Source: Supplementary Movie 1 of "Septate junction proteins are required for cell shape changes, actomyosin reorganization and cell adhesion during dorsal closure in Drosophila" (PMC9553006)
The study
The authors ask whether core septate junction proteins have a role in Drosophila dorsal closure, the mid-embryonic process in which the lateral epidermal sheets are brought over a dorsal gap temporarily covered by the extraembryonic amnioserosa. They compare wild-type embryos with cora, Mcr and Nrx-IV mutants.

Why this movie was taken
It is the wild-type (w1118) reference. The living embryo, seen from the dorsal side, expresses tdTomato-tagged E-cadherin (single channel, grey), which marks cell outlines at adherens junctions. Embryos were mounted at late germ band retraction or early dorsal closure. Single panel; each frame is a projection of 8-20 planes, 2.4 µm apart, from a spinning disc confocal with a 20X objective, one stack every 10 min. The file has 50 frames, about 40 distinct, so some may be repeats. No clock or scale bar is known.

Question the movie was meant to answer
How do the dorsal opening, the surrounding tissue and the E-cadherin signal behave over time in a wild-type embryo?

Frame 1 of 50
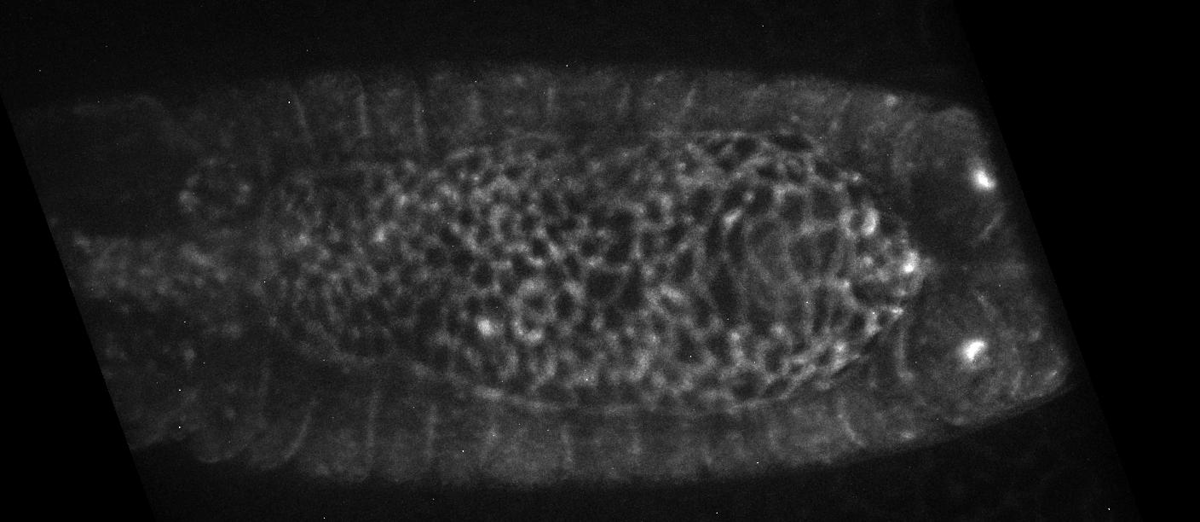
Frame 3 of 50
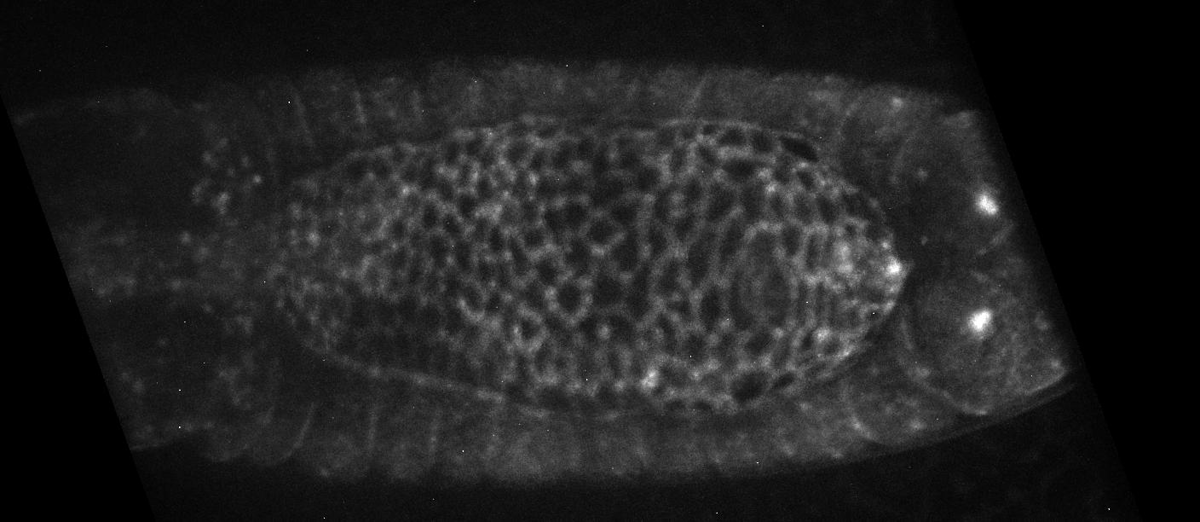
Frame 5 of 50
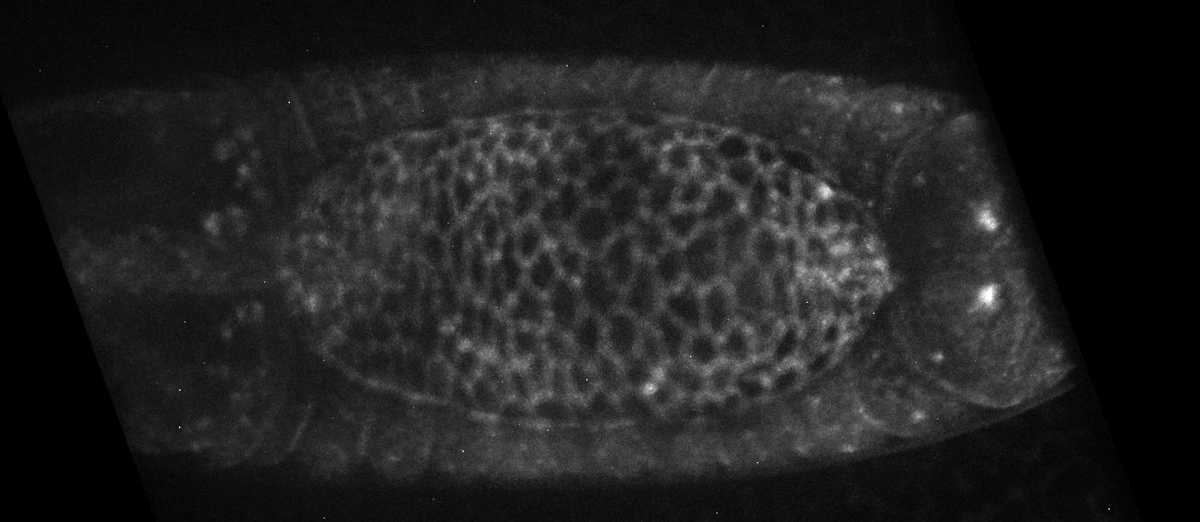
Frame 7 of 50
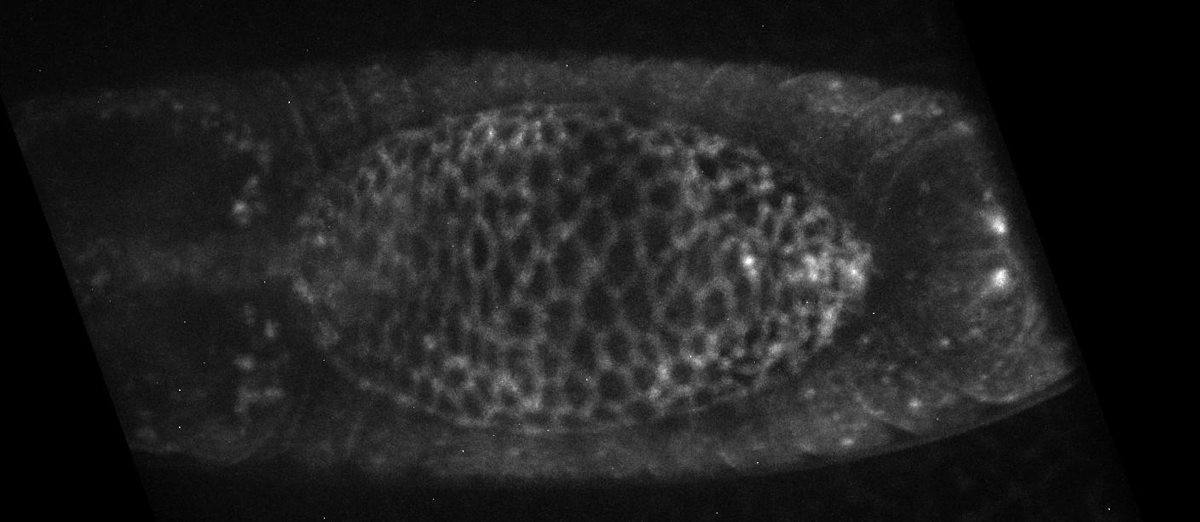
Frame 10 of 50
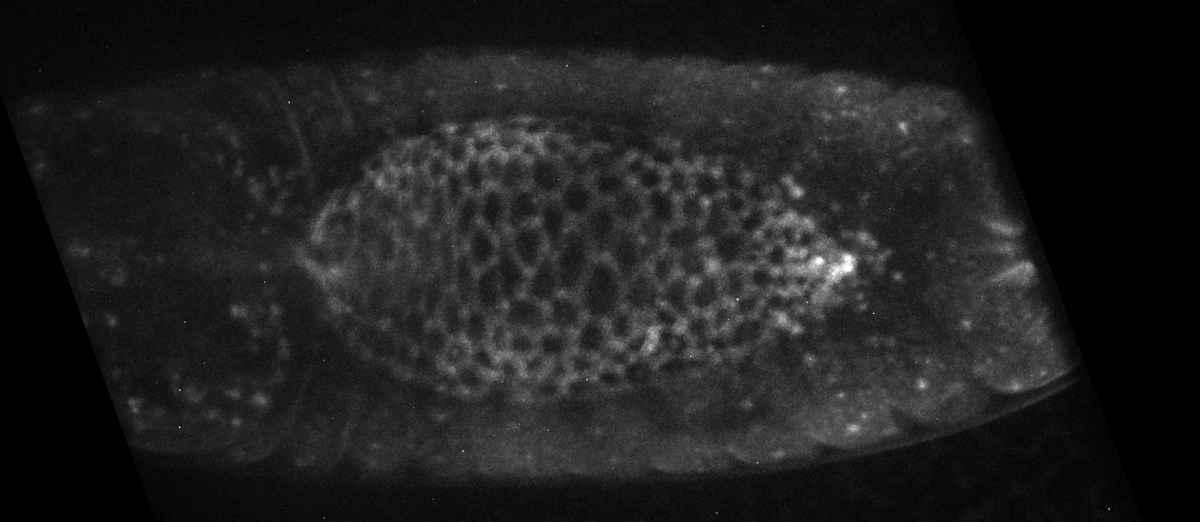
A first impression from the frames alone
Bilateral clusters of rounded E-cadherin-positive bodies lie ahead of the opening well before closure. Seen: groups of rounded bodies sit on both sides near the head end from the earliest frames and are clear by frames 3-10. They become less compact as similar bodies appear more widely over the trunk in frames 12-18. The notes explain trunk puncta mainly as amnioserosa debris or midgut, but these predate most amnioserosa loss. Established: embryonic macrophages arise in the head, disperse, and engulf dying cells; red fluorescent proteins often stay visible in acidic compartments. Inference: some later puncta may be head-derived macrophages carrying tagged material rather than amnioserosa remnants. Individual bodies were not tracked from head to trunk.

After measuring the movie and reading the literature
Head bodies near fly closure: probably scavenger cells
From the first frame, two groups of small fluorescent bodies sit either side of the midline at the back of the fly embryo's head and rearrange every ten minutes while nearby skin stays recognisable, which fits corpse-eating blood cells, though no marker proves it and no body was followed from head to trunk.

What cannot be tested comes first. The movie has one colour and one stack per ten minutes. No macrophage or lysosome marker was imaged and no body was followed from head to trunk, so cell identity and origin of trunk puncta are inferences.

The head bodies are real. On both sides of the midline, just ahead of the opening, 5-14 bright peaks stand out in 20 of 20 frames, against 0-2 equally strong dark peaks. They are about 15 px wide, roughly 6 um, often lobed or clumped, along the dark head lobes. Similar bodies occur in 3 of 3 mutant movies and a second wild type in Fig. 7A. In the Mcr movie they are present during germ band retraction. They precede amnioserosa loss, so they are not its debris.

They do not behave like fixed tissue. Ten minutes later, 43 of 157 head patches were recognised, against 116 of 146 in the adjacent segment folds and 106 of 139 in lateral epidermis, same frames. Changing patch or search size kept the gap. In the mutants head patches also scored below amnioserosa in 3 of 3, by a smaller margin. This shows rearrangement; it cannot separate migration from corpse turnover, depth change or head involution.

The best-supported reading, about 70%, is macrophages loaded with tagged corpse material. Published work shows macrophages leaving the head at stages 11/12 with engulfed corpses and staying motile, and dispersal at stages 13-15. Free or glial corpses remain the main rival.

The further step, that trunk puncta come from this pool, is not shown, and some measurements go against it. The head count does not fall. The apparent spread in frames 12-18 follows a brightness and position jump at frame 10-11. Nrx-IV flank counts fell rather than rose, though that measure is confounded. Behind the opening, small bodies first gather at the closing posterior canthus in frames 9-16, where amnioserosa cells are known to delaminate; local remnants explain those better. Only in the Nrx-IV movie do bodies visibly fill the neck gap, in frames 15-19, compatible with anterior dispersal.

The source paper pictures these bodies in Figs 1A, 5 and 7A without comment; keyword searches of its text and supplement found no mention of macrophages. Fig. 6 is unrelated. The biology is known. What is left is a caution: in these movies, loose E-cadherin puncta should not all be assumed to be amnioserosa debris.

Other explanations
1. Free corpses in head epidermis or brain, or corpses inside glia (about 17%). For: size fits, death is common in the embryo at these stages, and turnover of single corpses would also give low re-finding. Against: a clumped population persists in 20/20 frames. Not separable without a marker.
2. Junctions of a paired organ such as optic lobe pouch, or dorsal ridge (about 8%). For: symmetry, a ring in frame 1, an arc along the fold in frames 7-10. Against: the ring breaks up in 1-2 frames; 27% re-found against 79% for adjacent folds. Head involution could distort an organ.
3. Shed amnioserosa (about 3% for head clusters). Against: lies ahead of the opening at frame 1. For POSTERIOR trunk puncta it is the better explanation: few free bodies at frames 4-8, then small ones directly behind the closing canthus at frames 9-16, matching published delamination and caspase activity there.
4. Noise, hot pixels or yolk autofluorescence (about 2%). Hot pixels removed, dark-peak control 0-2.

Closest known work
Nearest: PMC7612538 (opened in part): macrophages leave the head at stages 11/12, engulf corpses and keep moving; same proposed behaviour, but shown with dedicated death and acid reporters. Left as new: only that tagged endogenous E-cadherin may label this cargo incidentally in closure movies, which is itself untested here.
PMC2830251 (opened in part): labelled hemocytes dispersing from the head, stages 13-15; different label.
PMC5852079 (opened in part): apoptotic particles and acid phagosomes inside embryonic macrophages, marker-based.
PMC8060507 (opened in part): macrophage vacuoles contain engulfed apoptotic cells.
PMC12402285 (opened in part): amnioserosa delamination mostly in anterior half and posterior canthi; supports local posterior remnants.
PMC3208594 (opened in part): E-cadherin endocytic vesicles during closure; subcellular.
PMC6516643, PMC7262594: search only, not opened.

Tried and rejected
First patch correlation rejected: hot pixels and embryo edge inflated it (empty background 0.9). Checks and the printed part of 16 gave no output; redone in 23, 39 and 42. A check masking swallowed some head clusters, so its trunk counts are not used. Nrx-IV flank counts fell 46->21: no evidence of a wave, and confounded by texture and geometry. Linking single bodies was not attempted: 10-min sampling with spacing similar to plausible displacement. Marker tests cannot be run on these single-channel movies.

